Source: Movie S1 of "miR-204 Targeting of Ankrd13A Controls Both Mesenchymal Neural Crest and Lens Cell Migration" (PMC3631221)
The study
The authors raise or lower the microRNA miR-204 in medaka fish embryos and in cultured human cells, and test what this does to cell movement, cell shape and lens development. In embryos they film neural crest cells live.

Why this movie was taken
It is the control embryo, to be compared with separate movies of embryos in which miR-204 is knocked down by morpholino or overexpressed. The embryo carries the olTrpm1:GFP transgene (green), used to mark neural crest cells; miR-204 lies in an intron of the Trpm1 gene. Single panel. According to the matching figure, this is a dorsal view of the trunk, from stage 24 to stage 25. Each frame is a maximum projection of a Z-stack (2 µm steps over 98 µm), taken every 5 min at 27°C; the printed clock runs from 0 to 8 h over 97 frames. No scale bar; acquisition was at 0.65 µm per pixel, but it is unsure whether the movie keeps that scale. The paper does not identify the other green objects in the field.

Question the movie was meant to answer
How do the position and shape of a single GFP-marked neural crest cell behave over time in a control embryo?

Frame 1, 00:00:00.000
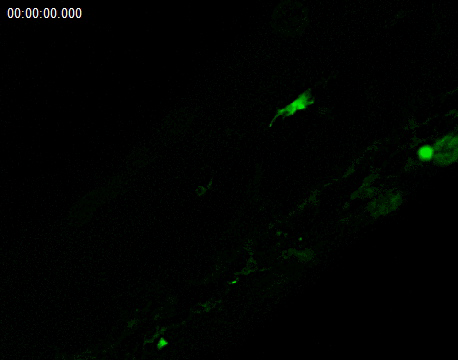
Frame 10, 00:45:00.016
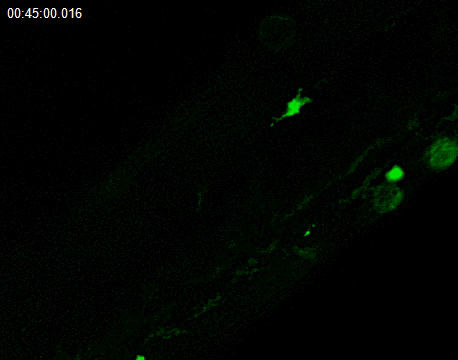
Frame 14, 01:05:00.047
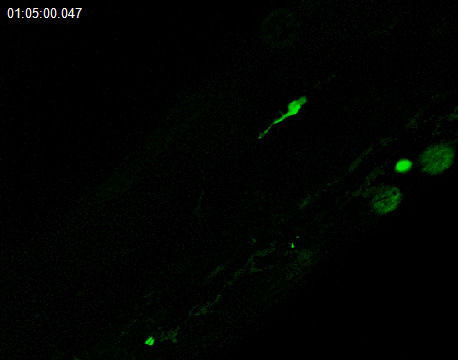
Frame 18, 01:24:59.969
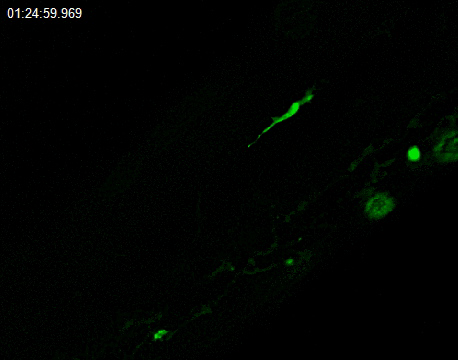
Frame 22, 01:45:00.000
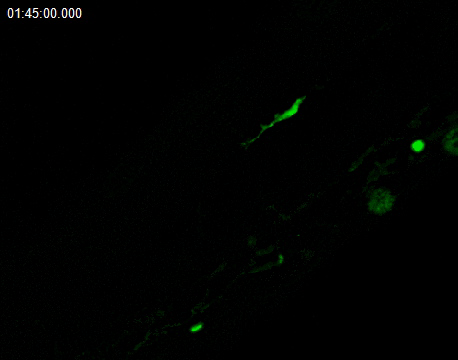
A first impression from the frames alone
Widely separated GFP bodies reverse direction at about the same times while the crest cell and trunk band stay put. Read by eye across the sheets, the sphere, the edge body, the far compact cell and the dim ring all shift along the trunk in the crest cell's later heading until about 0:40-1:05. They then all turn back. The sphere, edge body and compact cell share a second swing: forward between about 3:50 and 5:00, back by about 5:15-5:35. Step sizes differ, and the lower large body does not clearly join in. Whole-embryo drift would also move the crest cell and band. My notes treated these bodies as independently motile; part of their travel may instead be passive, on a layer or in a space that slides relative to the trunk, such as surface epithelium, yolk-sac surface or fluid. Rhythmic contractions of surface layers are known in medaka embryos; at one frame per 5 min a fast rhythm could appear as slow swings. If so, other cells in this field cannot be compared with the crest cell without subtracting the movement of their own layer.

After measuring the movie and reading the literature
Green bodies shuttle together weakly, one dot oppositely
Beside a migrating neural crest cell in one medaka embryo, several green bodies move back and forth along the trunk while the tissue band stays still; their movements are weakly linked, and a small bright dot mostly goes the opposite way, so they do not all ride on one rigid sliding layer, but whether any of the motion is passive was not tested.

Two things cannot be tested with this movie: how deep each body lies, and what moves it. Only projections at 5-min intervals exist. What follows is about motion in one embryo.

Beside the neural crest cell lie other green objects. I tracked six along the trunk. In the first swing 4 of 6 go forward and back: sphere (+37/-35 px), edge body, ring and compact cell. The lower large body does not, and a small bright dot that the reader missed goes the other way (-78/+38). In the second swing only 2 of 5, sphere and edge body, complete the swing; the lower body goes forward without returning and the compact cell hardly moves. The compact cell is cut by the image border at its first turn. The trunk band shifts by at most 1 px throughout, with a synthetic 12 px shift recovered, so stage drift is not the cause. The crest cell is almost still only at first; in swing two it advances.

Are the motions linked? Weakly, yes. The mean correlation of four bodies is 0.23 (p=0.021) and a common mode including the dot is stronger than chance (p=0.004). The dot opposes the sphere in 34 of 40 frames in which both move (r=-0.70, p=0.034 after correction), though in 21 of 21 early frames and only 13 of 19 later ones, and in one of four phases both move the same way. Against linkage, no same-direction pair survives correction, neither swing alone is significant, and sphere and compact cell are uncorrelated in frames 37-68. Planted motion sharing half its variance was always detected, so strong rigid coupling of sphere and compact cell would have been seen.

One rigid layer carrying all the bodies is therefore contradicted. I still slightly prefer separate motile cells (45%) to two-layer or return-flow carriage (35%), but the linkage tests count against full independence, and active motility is inferred, not shown. Aliased contraction is unlikely, as steps are smooth and the sphere's shape barely depends on speed, but it is not excluded.

Neither other movie shows clear shared reversals, but both are weak tests. In the morphant movie skin texture and crest cell drift alike at about 2.1 px per frame, so subtracting tissue movement matters there.

The paper's Results, imaging Methods, Figure 1 and Figure S1 do not describe these movements. The nearest opened paper shows killifish cells dragged by a surface layer; the weakly linked shuttling and counter-moving dot remain as a modest new case.

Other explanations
1. Partial passive carriage, as two layers or a flow with a return path (about 35%). For: common mode p=0.004; sphere-dot opposite in 34 of 40 moving frames; trunk band still. Against: in 56->65 sphere and dot move the same way (-19, -33); compact decouples in swing two; swing-wise mean correlations not significant. Depth untested.
2. All bodies on one rigid sliding layer (about 5%). Against: dot opposite, lower body out of step in swing one, unequal steps; sharing of 50% or more of variance would have been detected by the test used for sphere and compact cell.
3. Cells signalling to, or contacting, one another so that they turn together (about 8%). Sphere and edge are neighbours with a 2-frame lag; ring and compact cell are far away. Untested.
4. Fast contraction aliased by 5-min frames (about 3%). Against: smooth multi-frame steps, still band, sphere aspect ratio only weakly tied to speed (r=0.20, median 1.16). Not excluded.
5. Whole-embryo drift (under 2%): contradicted by the band; real in Movie S2.
6. Tracking or image-border artefact (about 2%): affects the compact cell's first turning time and the border-clipped edge body, not the sphere or dot.

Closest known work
Nearest opened paper: PMC5465322 (killifish): embryonic cells both crawl on and are dragged by the overlying enveloping layer. Same: passive carriage plus own motility in a fish embryo. Different: epiboly stage, layer imaged, no back-and-forth swings reported in the passages read. 
PMC4893160 (opened): zebrafish trunk neural crest, saltatory motion, protrusion collapse on contact. Different: no opposite or shared shuttling of separated bodies in the passages read. 
PMC3631221 (opened): same movie, crest cell only. 
PMC4398973, PMC4509518 (search openings only): contact inhibition of locomotion in vivo. 
Left as new: weakly linked shuttling with a counter-moving dot beside still trunk tissue, one embryo. Rhythmic surface contraction in medaka: two searches found no paper on it; it stays background knowledge.

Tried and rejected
First tracker jumped between bodies, replaced. Proximal band window overlapped the sphere and summed registration accumulated error; both discarded. A check stopped at the ring; completed in a check. Movie S2 crest tracker stalled after about frame 60, later frames unused. My earlier statements that the dot opposes the sphere 'both times' (it does in 3 of 4 phases), that bodies are 'not visibly sheared' (not measured until) and that shared timing is mostly chance (a check speaks against it) are withdrawn or narrowed. Searches for the bodies' identity were not decisive.

